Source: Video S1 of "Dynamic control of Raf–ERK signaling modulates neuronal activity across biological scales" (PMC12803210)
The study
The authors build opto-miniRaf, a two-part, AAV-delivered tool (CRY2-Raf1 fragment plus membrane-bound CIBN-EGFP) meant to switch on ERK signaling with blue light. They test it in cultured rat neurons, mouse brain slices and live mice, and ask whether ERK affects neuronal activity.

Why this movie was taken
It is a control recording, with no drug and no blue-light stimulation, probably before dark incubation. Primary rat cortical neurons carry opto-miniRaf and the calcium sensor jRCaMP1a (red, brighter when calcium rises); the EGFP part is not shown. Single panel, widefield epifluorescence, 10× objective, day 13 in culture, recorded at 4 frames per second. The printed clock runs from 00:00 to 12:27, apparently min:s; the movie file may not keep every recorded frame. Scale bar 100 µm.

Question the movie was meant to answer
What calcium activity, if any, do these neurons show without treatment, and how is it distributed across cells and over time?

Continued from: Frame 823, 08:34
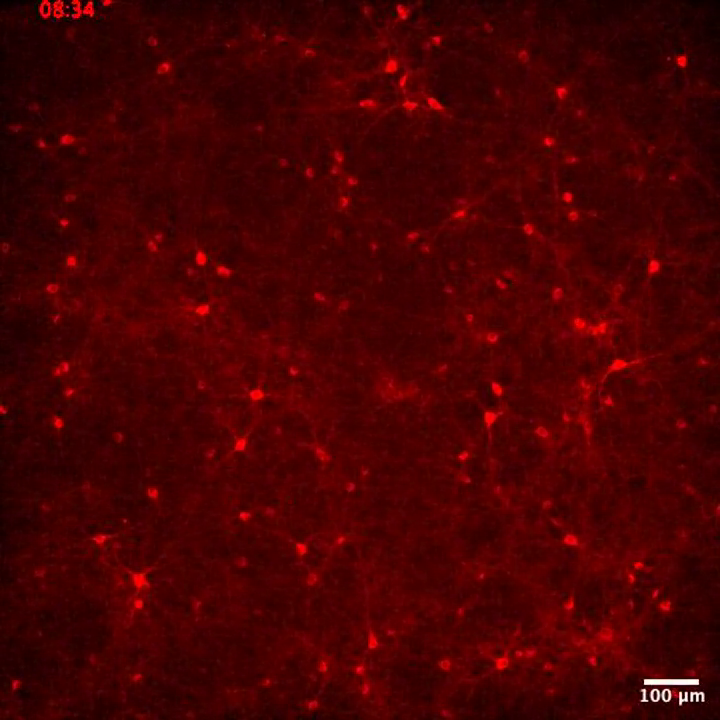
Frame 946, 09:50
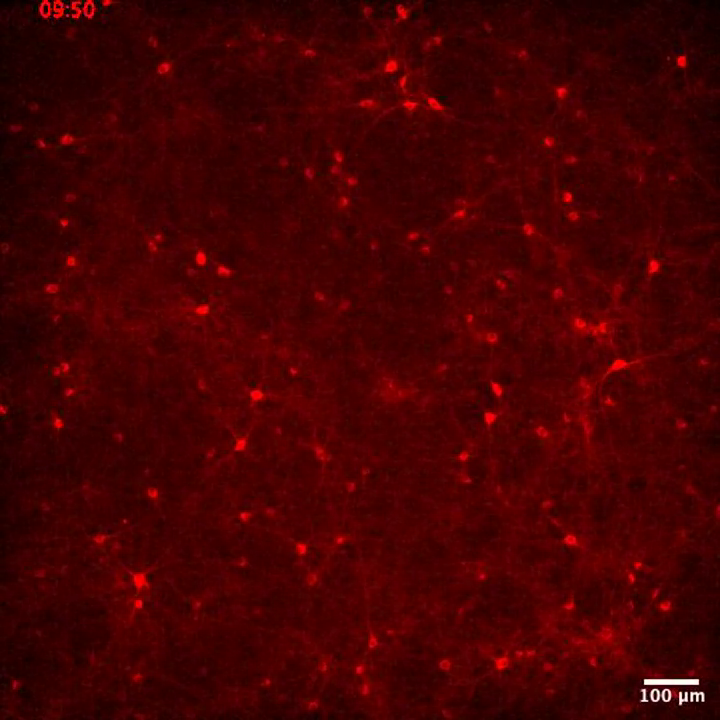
The network ends its restricted bout and then fires further shared ones. By 08:35 the low-lying neuron has fallen to about half its rise and a second later it is near rest; the descending dendrite of the lower bright cell right of centre fades more slowly, over the same few seconds. Spiking has probably stopped, leaving pumps and exchangers to clear calcium.

About half a minute later, at 09:10, cells rise by about 7% with the low-lying neuron up 11%, and a weaker lift near 09:19 involves a less consistent set of cells. The main event is at 09:36: three quarters of the neurons brighten, by about 10% on average, the low-lying neuron gains 24% in its soma and 12% in its long dendrite, and the crowded cells at lower right gain about 19%. One second later nearly all of it is gone. The same neurons lead as in the bouts at 04:04 and 07:32, which fits a recurrent circuit that recruits them each time.

By 09:50 the neurons are near rest and slightly dimmer than before, which fits slow bleaching. Firing is intermittent, but it can reach most of the culture.

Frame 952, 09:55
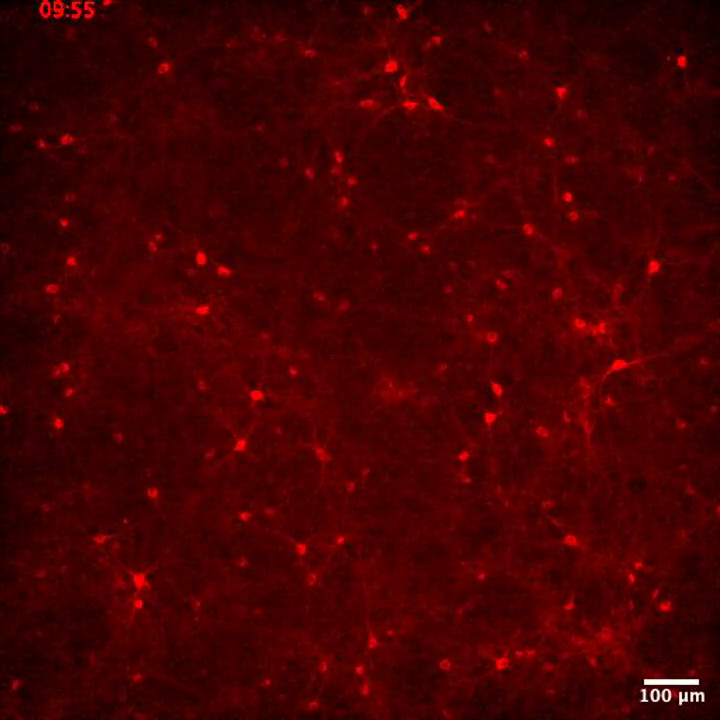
The network fires a brief shared bout and recovers within this interval. At 09:51 the neurons are at rest. By 09:52 the average cell gains about 11% and more than three quarters take part: the low-lying neuron rises by 19% in its soma and 12% along its long, straight dendrite, the crowded cells at lower right by about 15%, and the neurite haze by 8%. By 09:54 only 1–2% of the rise remains, and by 09:55 the signal is at its starting level.

A rise within about a second and an equally quick fall fit synchronous spiking through recurrent synapses, then calcium extrusion and release by jRCaMP1a. The haze takes a larger share of this rise than at 09:36, so some change in illumination may add to it, but cells of equal brightness respond unequally and in the same ranking as before. The compact pair right of centre barely changes, though display saturation could hide a rise there.

Only about 16 seconds separate this bout from the one at 09:36. Depressed synapses recover largely within that time, so recurrent excitation could recruit the same cells again.

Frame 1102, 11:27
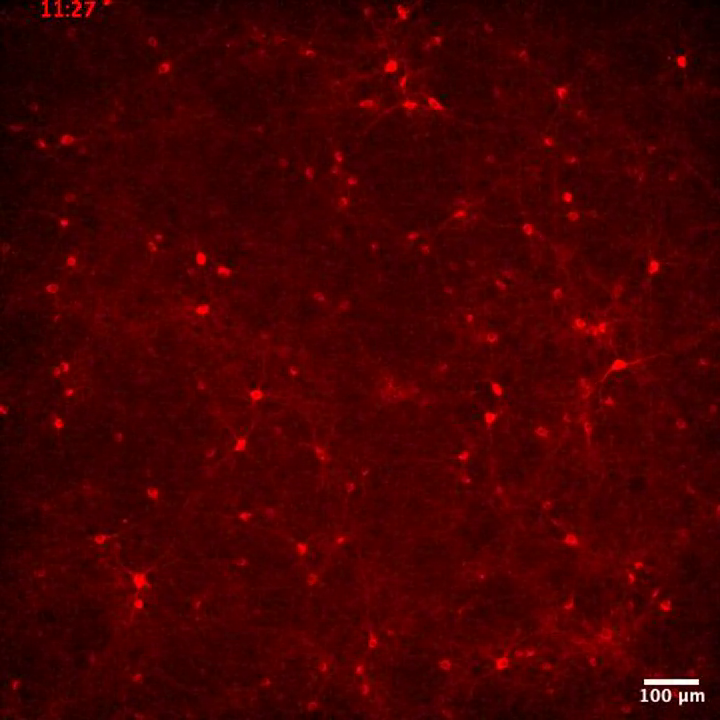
The network fires two more shared bouts, then settles. At 10:10 the average neuron gains about 7%, with the low-lying neuron up 16%, and nearly all of it is gone by 10:11. At 10:21 the average gain is about 9%, the low-lying neuron rises by 21% in its soma and 13% in its long dendrite, and the crowded cells at lower right gain 17%. This second bout fades more slowly: the low-lying neuron is up 16% again at 10:24 and still 7% at 10:25, so that cell probably went on spiking after most of the culture stopped.

These follow the 09:52 bout by about 18 and 29 seconds, so bouts come in a cluster here. In cortical cultures without inhibition, shared events also come in series, probably promoted by synaptic facilitation and ended by slower adaptation (PMC3795681), though on a shorter timescale.

A weak lift near 10:50 raises the low-lying neuron by about 12%, and cells otherwise stay near rest to 11:27. Single cells still act alone: the small soma at the lower left edge brightens by half near 11:18, and the descending dendrite of the lower bright cell right of centre stands out at 11:24 with no change elsewhere. The slow dimming of haze and faint somata fits bleaching.

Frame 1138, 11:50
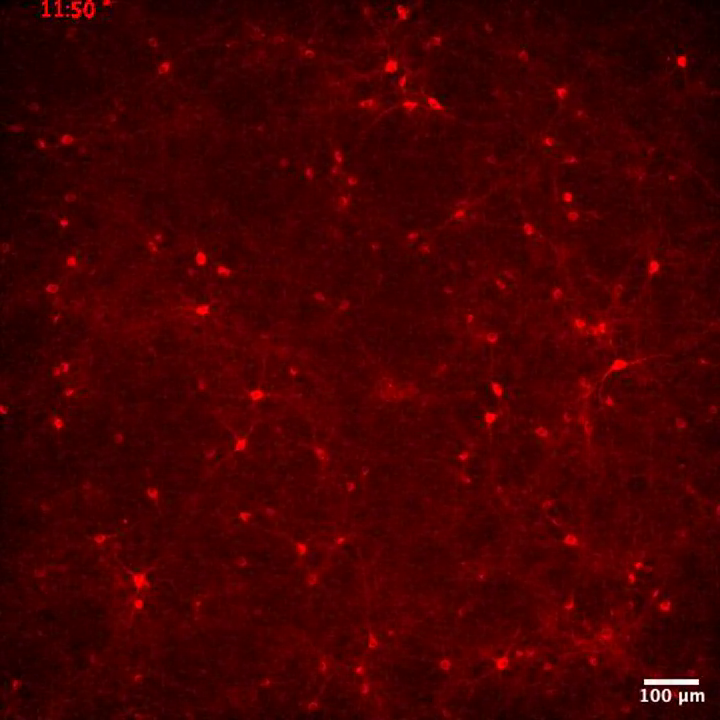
The network shows no clear shared bout over these 23 seconds. The neurons that led earlier bouts, including the low-lying one with the long, straight dendrite, the crowded cells at lower right and the large branched neuron at lower left, stay near rest second by second. The low-lying neuron lifts by about 9% near 11:47 with cells up by 4%, but the haze gains only about 1% and the set of cells matches the earlier bouts poorly, so this is at most scattered firing.

Most neurons therefore probably sit near resting calcium, with extrusion balancing leak and any sparse spikes. A bout as brief as the one at 09:52 would have shown as a sharp rise and fall, and none is present.

The haze and a few faint somata end slightly dimmer, which fits continued sensor bleaching. The pause follows a cluster of bouts between 09:36 and 10:21, so this spontaneous activity looks irregular, with runs of bouts separated by longer quiet stretches.

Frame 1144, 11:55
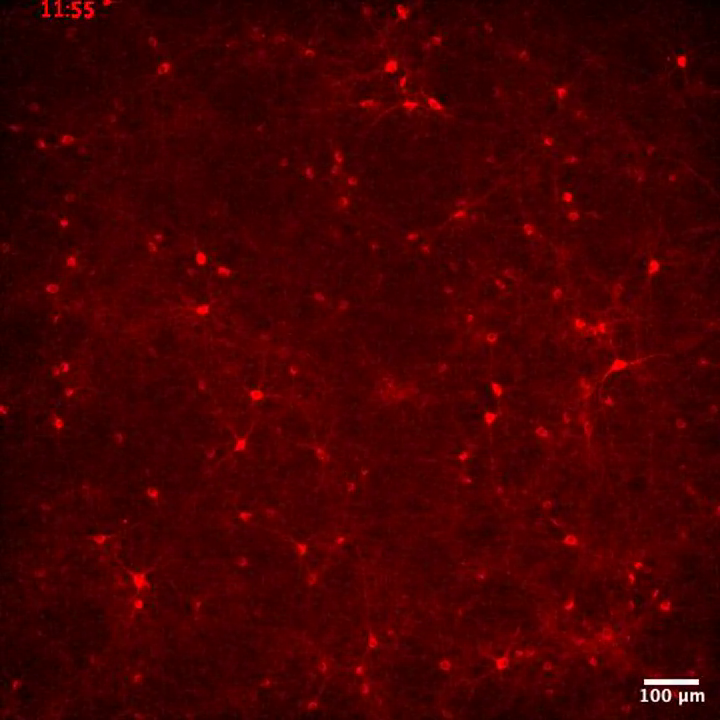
The network fires another strong shared bout, ending the quiet stretch noted at 11:50. At 11:51 the neurons are near rest. By 11:52 the average cell gains about 16% and more than nine in ten take part: the low-lying neuron rises by 22% in its soma and 14% along its long, straight dendrite, the crowded cells at lower right by about 23%, a small neuron just above them by nearly 30%, and the neurite haze by 10%. By 11:54 about 3% is left, and by 11:55 the signal is at its starting level.

The size, the fast rise and fall, and the ranking of the cells closely repeat the bouts at 04:04 and 07:32. This strengthens the case for a recurrently connected network that synaptic excitation recruits in the same pattern, with a few spikes per cell loading soma and dendrite before extrusion restores rest. The quick decay is within reach of jRCaMP1a, whose signal halves in about 0.6 s after activity in the mouse visual cortex (PMC4846379).

The compact pair right of centre barely changes, but it lies near display saturation, so it says little. Illumination could add to the haze, yet cells of equal brightness respond by very different amounts.

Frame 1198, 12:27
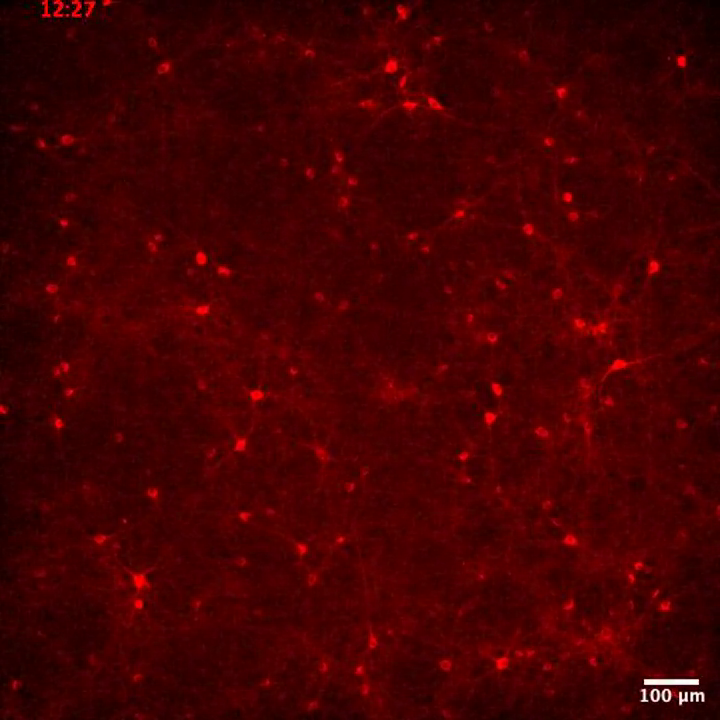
The network ends the recording without another clear calcium event. From 11:56 to the end the average neuron stays within about 4% of its resting signal, and the low-lying neuron with the long dendrite, the crowded cells at lower right and the large branched neuron at lower left stay nearly level. Most neurons therefore probably sit near resting calcium, with extrusion balancing leak and sparse spikes. The haze and several faint somata end slightly dimmer, as expected from slow jRCaMP1a bleaching; over the whole recording cells and haze have each lost about a tenth of their signal.

Overall, this unstimulated culture fires brief, irregular bouts that reach most of its neurons, always led by the same cells, and separated by quiet stretches of tens of seconds to over two minutes. The bouts are modest in size, mostly 7–16% on average, and over within a few seconds. Weaker bouts and single-cell events fill some of the gaps. Such a baseline would leave room for a rise or fall in the number or size of bouts to show, while bleaching could mimic a small fall in overall brightness. This recording alone says nothing about ERK's effect.

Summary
These cultured cortical neurons form a synaptic network. Spikes and synaptic input let calcium in through voltage-gated channels and NMDA receptors, and jRCaMP1a reports it as slowed, indirect brightening. Between events the cells sit near rest, with pumps and exchangers probably holding calcium low. Nine clear shared bouts interrupt this, near 01:50, 04:04, 06:22, 07:32, 09:36, 09:52, 10:10, 10:21 and 11:52. In the strongest (04:04, 07:32, 11:52) the average neuron gains 14–16% and about nine in ten take part; the low-lying neuron gains about 20% in its soma and 14–17% in its long dendrite. Most bouts rise within about a second and fade within one to two; the first builds over about three seconds, and the low-lying neuron stays raised longest after 10:21. Weaker or more restricted rises occur near 00:52, 05:16, 05:42, 08:32 and 09:10. Recurrent excitation probably recruits these cells; inhibition, synaptic depression and adaptation could end each bout. Cells and haze lose about a tenth of their signal by 12:27, probably largely through bleaching. ERK activity itself is not reported.

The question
Largely answered. The untreated neurons fire brief, irregular, culture-wide bouts of modest size: at least nine in about 12.5 minutes, roughly 0.7 per minute, with gaps from about 11 s to over two minutes. This is a lower limit, since frames were compared 1.25 s apart and shorter or weaker events can be missed. Activity reaches most cells but is uneven. The low-lying neuron, the crowded cells at lower right and several dim somata respond most, and the same ranking returns in every bout, even among cells of equal brightness (correlation 0.7–0.8). Brief dips in the whole field do not show this ranking, and a companion recording of the same neurons does. Illumination or focus flicker is therefore unlikely to be the cause, though it may add to the haze. The brightest somata barely change, probably because they are near display saturation. Single spikes may go undetected.

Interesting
1. The same neurons lead every bout. They could belong to a strongly connected subset, fire more spikes, or simply report calcium better. The repeated ranking is clear; its cause is uncertain. Paired patch recording, glutamate-receptor blockers and a test of each cell's response to a fixed number of evoked spikes would separate these.

2. Bouts cluster. Four occur between 09:36 and 10:21, 11–18 seconds apart, while earlier gaps reach 70–138 seconds. A slow rise in excitability or a fall in inhibition could do this, or it could be chance with so few events. Confidence is low. Longer recordings, an electrode array, and GABA-receptor block would test it; tetrodotoxin should abolish the bouts.

3. Some activity is private. The small soma at the lower left edge brightens by two thirds near 05:04 and by half near 11:18 while the rest of the culture stays near rest, and it also joins shared bouts. It may fire bursts on its own or receive a local input. The events are clear, their origin uncertain. Patching that cell with synaptic blockers would distinguish intrinsic from synaptic drive.

